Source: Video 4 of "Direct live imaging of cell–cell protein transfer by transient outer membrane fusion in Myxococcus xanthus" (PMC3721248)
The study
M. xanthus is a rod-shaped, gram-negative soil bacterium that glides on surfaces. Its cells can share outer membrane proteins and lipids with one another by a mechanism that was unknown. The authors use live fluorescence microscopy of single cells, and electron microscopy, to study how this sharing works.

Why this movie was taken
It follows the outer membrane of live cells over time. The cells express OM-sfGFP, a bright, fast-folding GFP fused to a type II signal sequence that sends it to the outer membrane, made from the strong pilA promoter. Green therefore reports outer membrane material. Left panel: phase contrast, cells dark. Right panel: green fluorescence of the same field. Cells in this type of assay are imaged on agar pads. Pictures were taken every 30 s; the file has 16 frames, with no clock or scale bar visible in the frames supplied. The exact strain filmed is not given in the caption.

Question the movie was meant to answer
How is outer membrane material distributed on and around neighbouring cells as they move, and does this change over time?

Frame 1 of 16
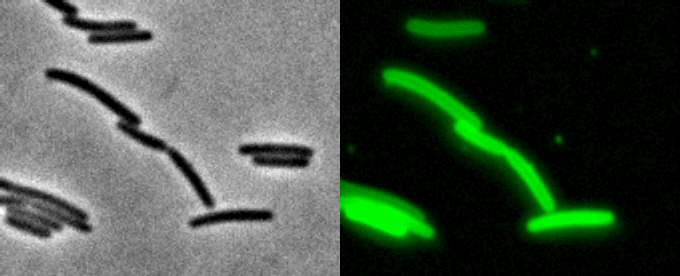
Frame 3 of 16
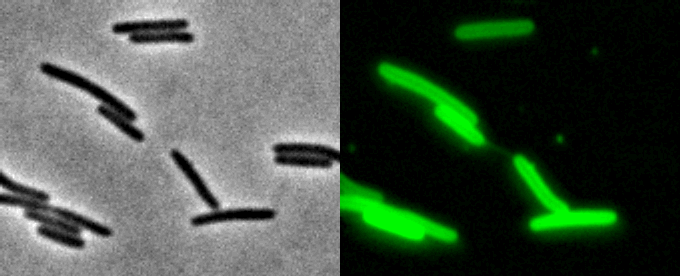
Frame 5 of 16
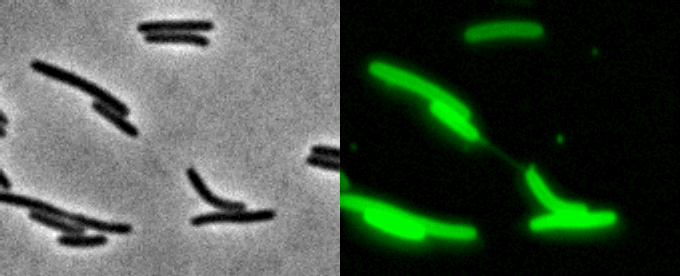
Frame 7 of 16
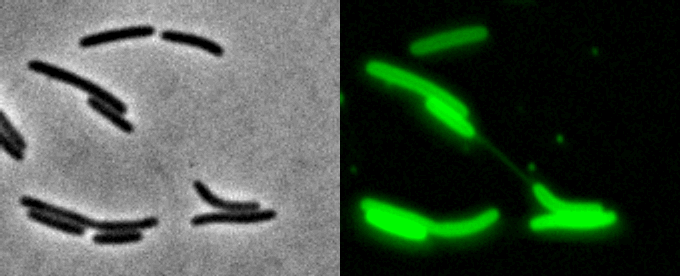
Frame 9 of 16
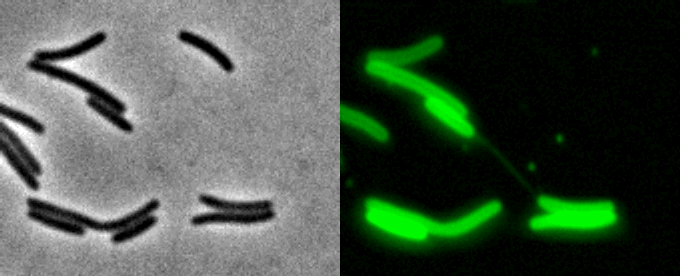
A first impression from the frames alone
Two separating poles draw out a labelled outer membrane thread that lengthens without thinning in proportion. In frames 1-2 the two poles are joined. By frame 3 a thin OM-sfGFP thread spans the gap, and it lengthens to roughly 2.5-3 times its first length by frames 8-9. Its far end follows the third cell's moving pole, it has no cell body in phase contrast, and its label per unit length does not fall as simple stretching predicts. Inference: lipid and reporter are fed into a membrane tether from one or both cell surfaces. If the two outer membranes are continuous, this is a candidate route for protein sharing. A sister-cell remnant, or adhered membrane that never fused, would look the same here.

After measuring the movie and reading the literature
Separating cells stay joined by a membrane thread
In one pair of gliding bacteria, cells that moved apart stayed joined by a thin outer membrane thread that grew about threefold longer without dimming as simple stretching would predict; the source paper already shows this very event, but I did not find the brightness measured there.

What could not be tested comes first. Both cells are green and clipped, so this movie cannot show where the thread's material comes from, or whether the two outer membranes are continuous. No bleaching, mutant or two-colour movie of this kind of event was supplied.

What is seen, in one pair: two touching cells part, and a thin green thread joins them in 14 of 14 frames after they separate. The gap between the poles grows 2.9-fold over frames 3-9, then stops. Central brightness changes by 5%, where a fixed amount of label would fall to about a third; the slope is +0.12 (-0.16 to +0.39), not -1. Other fits are less flat: area per length falls to 0.85 in the middle and 0.66 in an outer window. All exceed the prediction for simple stretching, so the first reader's wording holds, but 'constant' would claim too much.

The likely reading is a fluid membrane tether supplied by one or both cells. A trail stuck to the agar is less likely: the thread shifts sideways by 5-7 pixels, less than I first reported, and drifts partly back. The paper shows a tube attached to a pole inside a slime trail, so this rival stays alive. The cells could also be recent sisters, since this species divides its outer membrane after its wall.

Other movies: threads appear in 2 of 5, and one could be measured. In Video 6 the thread grows from 17 to 47 pixels without dimming, but its brightness doubles. In Video 2 protein passes to a neighbour that then leaves with no visible thread, so a visible thread need not follow transfer.

The route for sharing must be split. The paper shows dye exchange along a tube and between tube-joined cells. It found no significant exchange of OM-sfGFP or OM-mCherry through tubes, and treats tubes as the mark of a contact where membranes have fused.

The finding belongs to the source paper: the text describes it and Figure 3A shows this event frame by frame. Electron microscopy and an inner membrane marker identify tubes as outer membrane. What remains is a small measurement, in two threads, that tether physics would lead one to expect. The caption's 30 s per frame conflicts with Figure 3A's labels, which imply 15 s.

Decisive next step: bleach a two-colour tube while it lengthens, in wild type, traA and marked sisters.

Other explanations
1. OM trail in slime behind a moving pole. For: such trails are real, and Figure 5-figure supplement 1 shows a tube attached to a pole within one; they too give steady label per length; a spot is left behind here. Against: the thread's own ridge shifts 5-7 px by frame 9 and leaves the spot by 14-17 px. The shift is modest, partly reversed by frame 16, and a loosely stuck tube is possible. About 12%.
2. Remnant between recent sister cells. For: pole-to-pole contact in frames 1-2; M. xanthus divides its OM after its wall, with stretched OM between daughters (PMC12132463). No division filmed, nothing decides it. About 30% for the ORIGIN of the junction; compatible with a supplied tether.
3. Adhered, unfused membrane pulled from one cell. Looks the same with both cells green. About 25%.
4. Stretching of a fixed amount of label. Disfavoured by central amplitude (+0.12 slope) and, less strongly, by the outer-window fit (x0.66 against x0.41).
5. Type IV pilus. Unlikely: OM label; EM tubes in a pilA mutant; pili thinner.
6. Imaging artefact. Control lines flat, no repeated frames, fixed spot moves about 2 px. Gamma could alter the ratio but not turn a threefold fall into equal grey levels.

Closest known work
PMC3721248 (opened; source, nearest): same event, explained as an unresolved OM fusion site; differs only in not quantifying label per length in what I read. Left as new: that one measurement, in 1 OM-sfGFP thread and 1 DiO thread.
PMC12132463 (opened, passages): OM division lags wall division in M. xanthus, stretched OM between daughters; bears on the sister rival; no long tubes in the passages read.
PMC12045341 (opened, passages): fluid M. xanthus OM and diffusive exchange (D about 0.22 um2/s for one OM marker); makes supply plausible; no tube measured in passages read.
PMC6626042 (opened, one passage): exchange thought to be driven by membrane fusion; no tubes there.
PMC3211838 (opened, passages): pulled synthetic lipid nanotubes, radius set by curvature elasticity and tension, narrower at short length; same physics, not bacteria.
PMC5562445 (opened, keyword passages): nothing on OM tubes in the passages returned.
PMC4158809 (abstract only): vesicle chains linking M. xanthus cells.

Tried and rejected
Fixed-content stretching: disfavoured. Slime trail: first tested as chord against pole tips, which overstated the shift; redone ridge against ridge, giving 5-7 px, so the rival is raised from 5% to 12%. Bleaching: small on the fixed spot. Pole picking failed in frames 12-13, repaired. Video 6 segmentation failed, then worked. Loss from cell bodies: not measurable, clipped. Threads absent at other contacts in this movie: not scored (unlabelled partners or halo). Speeds: not given, since interval and scale are uncertain.

